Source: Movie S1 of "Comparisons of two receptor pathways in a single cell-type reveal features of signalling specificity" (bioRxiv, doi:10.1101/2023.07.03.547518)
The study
The authors compare two receptor pathways in the root endodermis of Arabidopsis thaliana: the developmental receptor SGN3, activated by the peptide CIF2, and the immune receptor FLS2, activated by the bacterial peptide flg22. They use a line called 2-in-Endo (pSGN3::FLS2-GFP fls2 cif1 cif2). It expresses FLS2 in the endodermis and lacks the plant's own CIF1 and CIF2, so each pathway is switched on only by adding its peptide.

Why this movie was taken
To follow the Casparian strip membrane domain live after each peptide. Green is CASP1-GFP, which marks this domain in endodermal cells; FLS2-GFP is too weak to be seen at these settings. Left: 1 µM CIF2. Right: 1 µM flg22. Living seedling roots, confocal, 40x oil objective. The printed clock runs from 00:00:00 to 05:30:00 (h:min:s); the caption gives one image every 30 min, so many file frames are probably repeats. Scale bars 25 µm. The green bar at bottom right is presumably the intensity scale.

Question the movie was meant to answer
Does the CASP1-GFP pattern change over time after each peptide, and if so how and when?

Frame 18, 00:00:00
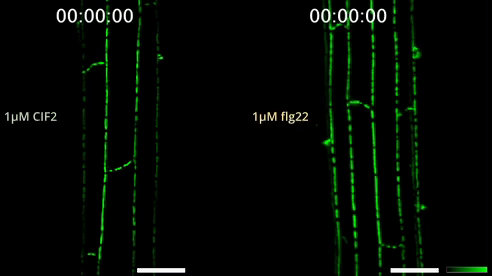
Each endodermal cell in these roots encircles itself with a belt of membrane where CASP1 and its relatives gather, and that belt directs lignin deposition into the wall as the Casparian strip. From other work, CASPs first appear as separate patches that fuse, and neighbouring cells align their belts so the lignified walls seal the path between soil and stele. CIF peptides made in the stele act as the test of that seal: while gaps remain, they leak outward and activate SGN3. Downstream the pathway splits: reactive oxygen drives lignification, whereas CASP-domain growth needs new protein synthesis but not that oxygen burst [PMC7196915].

These plants lack CIF1 and CIF2, so the belts have stalled unfinished. CASP1-GFP already sits in narrow lines along the walls between cell files and across the end walls, but dark gaps break it into dashes in both roots. Positioning of the domain therefore does not need CIF; closing it does.

The roots are not identical, but both are mosaics: each has one central file wall with long, nearly unbroken stretches beside walls that are plainly dashed. Each must be judged against its own start. The small outward spurs are probably end-wall belts seen at the cylinder's edge.

The experiment asks whether FLS2, placed in the same cells, can close these gaps as SGN3 should, or alters the domain differently.

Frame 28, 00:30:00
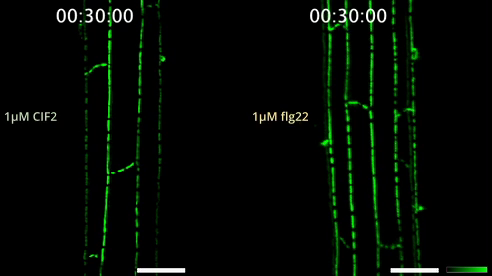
Neither peptide has visibly closed the gaps in the CASP domain after half an hour. In both roots the same dashes and breaks persist along the same walls, including the broken end-wall belts, and the longer unbroken stretches in the flg22 root were already there at the start.

That does not mean the receptors are silent. In other work, both SGN3 and FLS2 trigger kinase signalling and reactive oxygen within minutes, neither of which CASP1-GFP reports. Filling a gap probably takes longer because CASP proteins, once in the domain, barely move or turn over, so existing patches cannot simply spread into it. The cell would have to secrete more CASP at the patch edges, perhaps after new gene expression.

The fainter oblique end-wall belts that have become clearer on the flanks of the flg22 root are most likely existing ones brought into focus by a slight shift in depth, not new domains.

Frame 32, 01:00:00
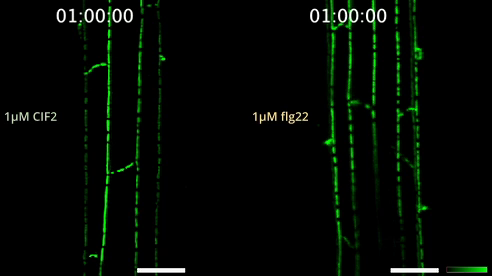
The CASP domains still have their gaps in both roots an hour after peptide addition, so neither SGN3 nor FLS2 signalling has yet produced visible repair. In the CIF2 root, the same dashes run along the file walls and across the end walls. Any extra continuity in its upper end-wall belt is too slight to call the start of fusion.

The flg22 root seems to lose CASP1-GFP from its central belts, including one end-wall belt toward the bottom, but the cells have probably not dismantled them. The fading is graded along the root and blurs the belts, while the flanks stay sharp and one oblique end-wall belt there shows more of its length. Because the endodermis is a cylinder, a root that tilts or drifts in depth would carry its central files out of the optical section first. CASPs are also known to be very stable once in the domain. Where the flg22 belts remain in focus, their gaps persist.

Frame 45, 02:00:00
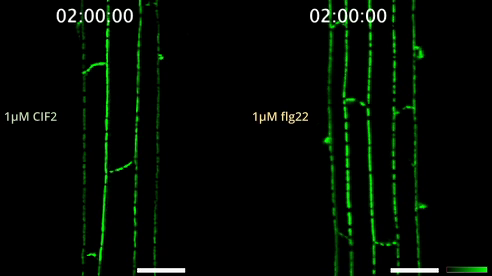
The CIF2-treated endodermis has begun to close its belts, and on most walls rather than in one place. From about 1.5 hours the dark gaps along the file walls fill with CASP1-GFP while the dashes on either side stay put, so that by 2 hours the remaining gaps are shallower almost everywhere and some of the narrowest are gone. The upper end-wall belt now runs as a nearly unbroken line; the lower end-wall belt and the outer file walls are still visibly dashed. Total CASP1-GFP in this root is about 1.5 times its starting level, so the cells are adding protein and not merely rearranging it. SGN3 signalling probably lets them deliver CASP at patch edges; in other work *CASP* transcripts also rise after CIF treatment [PMC7196915].

The flg22-treated cells had not dismantled their central belts. CASP1-GFP returns there progressively, and the lower end-wall belt reappears, still dashed, while the oblique belt on one flank fades. The cell files also crowd together on one flank and spread apart on the other, so the root is rolling through the optical section. The refocused belts still have clear gaps, including the wide break in the upper end-wall belt, so two hours of flg22 treatment has produced no evident closure.

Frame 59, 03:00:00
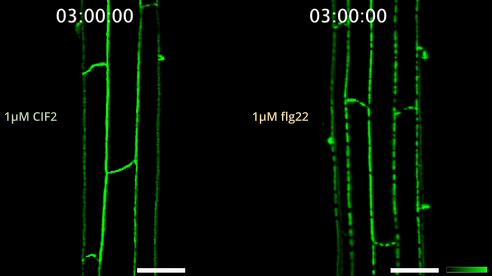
The CIF2-treated endodermis is now closing its CASP belts along much of their length. By 2.5 hours the central file walls had filled in substantially while the lower end-wall belt still showed breaks; by 3 hours that belt runs unbroken, the end-wall belt at the very top has joined its separate patches, and even the faint outer file walls are nearly continuous. Short notches remain toward the bottom of one central file, and the bottom end-wall belt has lengthened but is not yet joined. Total CASP1-GFP has reached about twice its starting level. The cell files keep their spacing, so neither rolling nor refocusing explains this. Filling between patches that stay in place fits SGN3 signalling driving local CASP addition at their edges. In *cif1 cif2* roots elsewhere, CIF2-induced closure was abolished by blocking protein synthesis [PMC7196915], which would account for a lag before the gaps fill.

The flg22-treated cells still have plainly broken belts on most walls. In the upper end-wall belt, thin, dotted CASP1-GFP now spans much of the former wide break, which could be slight local addition or a refocused stretch. The neighbouring end-wall belt keeps its gap. Faint parallel lines along both flanks are probably belts of adjacent files entering the section as the root rolls, though misplaced CASP1 cannot be excluded.

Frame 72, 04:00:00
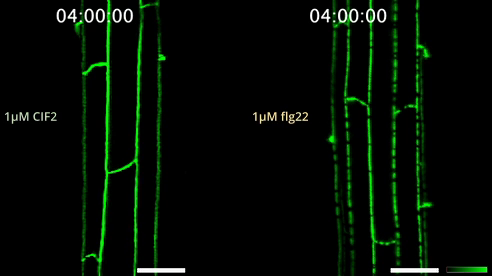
The CIF2-treated endodermis has moved from closing its belts to completing and reinforcing them. The last obvious break, in the end-wall belt at the bottom, was still open at 3 hours. It is bridged by 3.5 hours, and the belt now runs between its two file walls. The short notches in the central file have also filled by 4 hours. CASP1-GFP keeps accumulating, to about 2.6 times its starting level, and the belts broaden: most file-wall belts now appear about 1.4–1.7 µm wide against 1.1–1.3 µm at the start. The dim outer walls, where the display is not saturated, broaden too. SGN3 signalling therefore seems to add CASP along the whole domain and not only in the gaps.

The flg22-treated cells keep their interruptions, and the end-wall belt that was clearly split remains split. Some gaps nevertheless become shallower. On two central file walls the signal inside the gaps rises by about a half or more while the flanking dashes brighten little, and the bridged stretch in the upper end-wall belt looks more continuous. A third file wall keeps its gaps as it dims. Slow local addition is plausible, although these two walls also lie best in focus.

The parallel line on one flank is clearer and dashed, while signal on the opposite flank fades. That favours adjacent belts in a slowly rolling root over misplaced CASP1.

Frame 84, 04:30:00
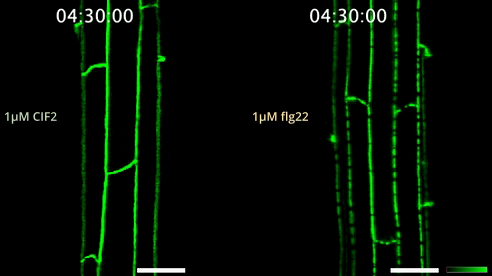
The CIF2-treated endodermis keeps loading CASP1 into belts that are already closed. The belts, essentially complete at four hours, stay continuous along the file walls and across all four end walls in view, but they are still brightening and broadening: CASP1-GFP in this root rises by nearly a tenth in this half hour, to about 2.8 times its starting level. No CASP1-GFP patches appear elsewhere on the membrane, although excess CIF2 can cause ectopic domains in other work [PMC8794472]. Continued growth makes sense here. A closed seal normally cuts SGN3 signalling off from CIF made in the stele, but peptide supplied from outside can still reach the receptor on the cortex-facing side, so the usual stop signal is probably missing.

The flg22-treated cells still do not close their belts. Individual dashes and gaps can be matched along the same walls, and the split end-wall belt keeps its break at the same place and about the same width. Such fixed positions fit a stable scaffold receiving little new CASP at its edges; the shallower gaps on the two central walls change only slightly here. The dimming of the upper file walls on one flank is probably further slight rolling, since their dash pattern is otherwise unchanged.

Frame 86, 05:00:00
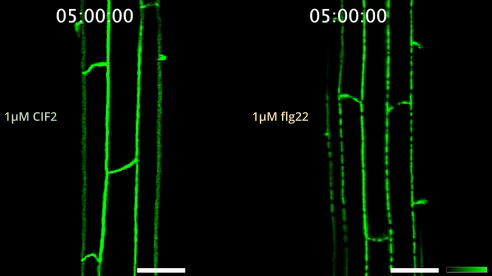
The flg22-treated endodermis still fails to close its CASP belts, while the CIF2-treated endodermis holds a continuous network and goes on adding CASP1 to it, now about three times the starting signal. The flg22 root has moved sideways, with slight further rolling and probably a change of depth: the faint parallel belt on one flank largely drops out of the section and the one on the other dims. Yet the dashes along the file walls remain, and the split end-wall belt keeps a gap of about the same width. A break that survives this movement belongs to the domain itself, not to focus.

The same reasoning works the other way for the neighbouring end-wall belt. Its once wide break stays bridged after the shift and now looks nearly continuous, and several gaps on two central file walls remain shallower than at the start. Slow, local CASP addition is therefore more plausible than before, though refocused stretches remain possible. FLS2 signalling may permit a little growth, or belts may grow slightly without any receptor input: roots lacking SGN3 still fuse some of their patches [PMC4164916]. Without an untreated root, the movie cannot separate these.

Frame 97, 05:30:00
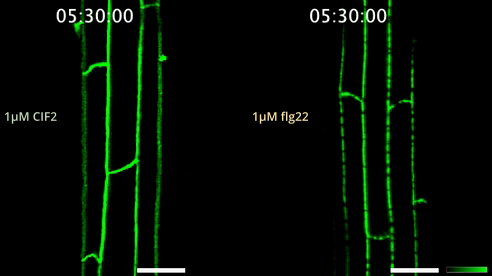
The two endodermes end in different states: CIF2-treated cells have closed, thickened CASP belts, and flg22-treated cells still have interrupted ones. In the CIF2 root CASP1-GFP is still rising, but by only a few per cent in this last half hour, to about 3.2 times its starting level. Most file-wall belts now appear about 1.6–2.1 µm wide.

In the flg22 root, the parallel belt, one end-wall spur and the top of the file wall beside that spur disappear, but the cells have probably not dismantled them. Loss on both flanks at once, while the central belts stay bright and equally spaced, suggests that the section now cuts the cylinder at a different depth. The remaining file walls keep their dashes, and the split end-wall belt keeps its break, perhaps crossed by a faint trace. About half of the gaps that can be followed from the start are still clearly open; the rest, mostly on two central walls, have partly filled.

Over 5.5 hours, then, SGN3 activation closes and enlarges the domain, while FLS2 activation in the same cell type leaves it incomplete. FLS2 is not silent: in a companion movie of the same background, flg22 switches on a *WRKY30* reporter clearly by two to three hours. Probably SGN3 engages a CASP-supply or patch-fusion step that FLS2 drives weakly or not at all. This movie cannot show whether flg22 triggered other outputs, such as lignin.

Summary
Endodermal cells use CASP domains to place the lignified Casparian strip, and SGN3 senses CIF peptide to complete them. Without CIF1 and CIF2, both roots start with correctly positioned but interrupted CASP1-GFP belts. With CIF2, nearly all gaps stay open for the first hour, begin to fill on most walls by 1.5–2 h, are gone from much of the central file walls by 2.5 h, and leave few breaks at 3 h. The cells bridge the last obvious end-wall gap by 3.5 h and look complete by 4 h. They do not stop there: CASP1-GFP rises throughout, to about 2 times its starting level at 3 h and about 3 times at 5.5 h, and the closed belts broaden, with the gain slowing only at the end. Patches stay in place while gaps fill, which fits local addition of new CASP; the movie does not show delivery. With flg22, one file wall keeps its gaps unchanged, one end-wall belt stays split, and the belts are still interrupted at 5.5 h. Another end-wall belt is bridged from 3 h, and gaps on two central walls become shallower, so slow partial growth is likely. Fading and reappearing belts in this root are mostly explained by rolling and depth changes.

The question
Yes for CIF2: CASP1-GFP changes from dashes to continuous belts, starting at about 1.5 h, mostly between 2 and 3 h, and complete by 3.5–4 h; its amount and belt width keep rising afterwards. Compare 00:00 and 01:00 with 03:00, then 04:00 with 05:30. For flg22, the pattern stays interrupted; 04:30 and 05:30 still show matching dashes and the split end-wall belt. About half of the gaps followed from the start are clearly open at 5.5 h, against none in the CIF2 root from 4 h. The movie clearly shows different outcomes in these two roots, but answers only partly whether flg22 changes the domain at all. The partial filling might be weak FLS2 action, CIF-independent growth or better focus on those walls. There is one root per treatment, no untreated root, and movement in the flg22 root. CASP1-GFP does not report lignin or early signalling.

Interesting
1. CIF2-treated cells wait a little over an hour before gaps fill. New protein is the likely reason: in *cif1 cif2* roots, blocking translation abolished CIF2-induced closure, and CIF raises *CASP* transcripts [PMC7196915]. I am fairly confident of the lag, less of which step sets it. Photoconvertible CASP1 would show whether new protein enters only at patch edges, and timed translation or secretion blocks would show when it is needed.

2. In the flg22 root one end-wall belt becomes bridged and gaps on two central walls partly fill, while a neighbouring end-wall belt and another file wall do not change. FLS2 might weakly support growth, or belts might mature slowly without CIF, as roots lacking SGN3 still fuse some patches [PMC4164916]. Confidence is moderate that filling occurs, low for its cause. Test it with z-stacks of untreated and flg22-treated roots, and with flg22 on *fls2 cif1 cif2* plants lacking the transgene.

3. The CIF2 belts keep brightening and broadening after they close, including the dim outer walls. Peptide supplied from outside may bypass the shut-off that a finished seal imposes on CIF from the stele. I am confident of the continued rise, moderately of true widening, because brightness and oblique viewing can exaggerate width. Test it by washing CIF2 out at 4 h and measuring domain width in 3D across doses.

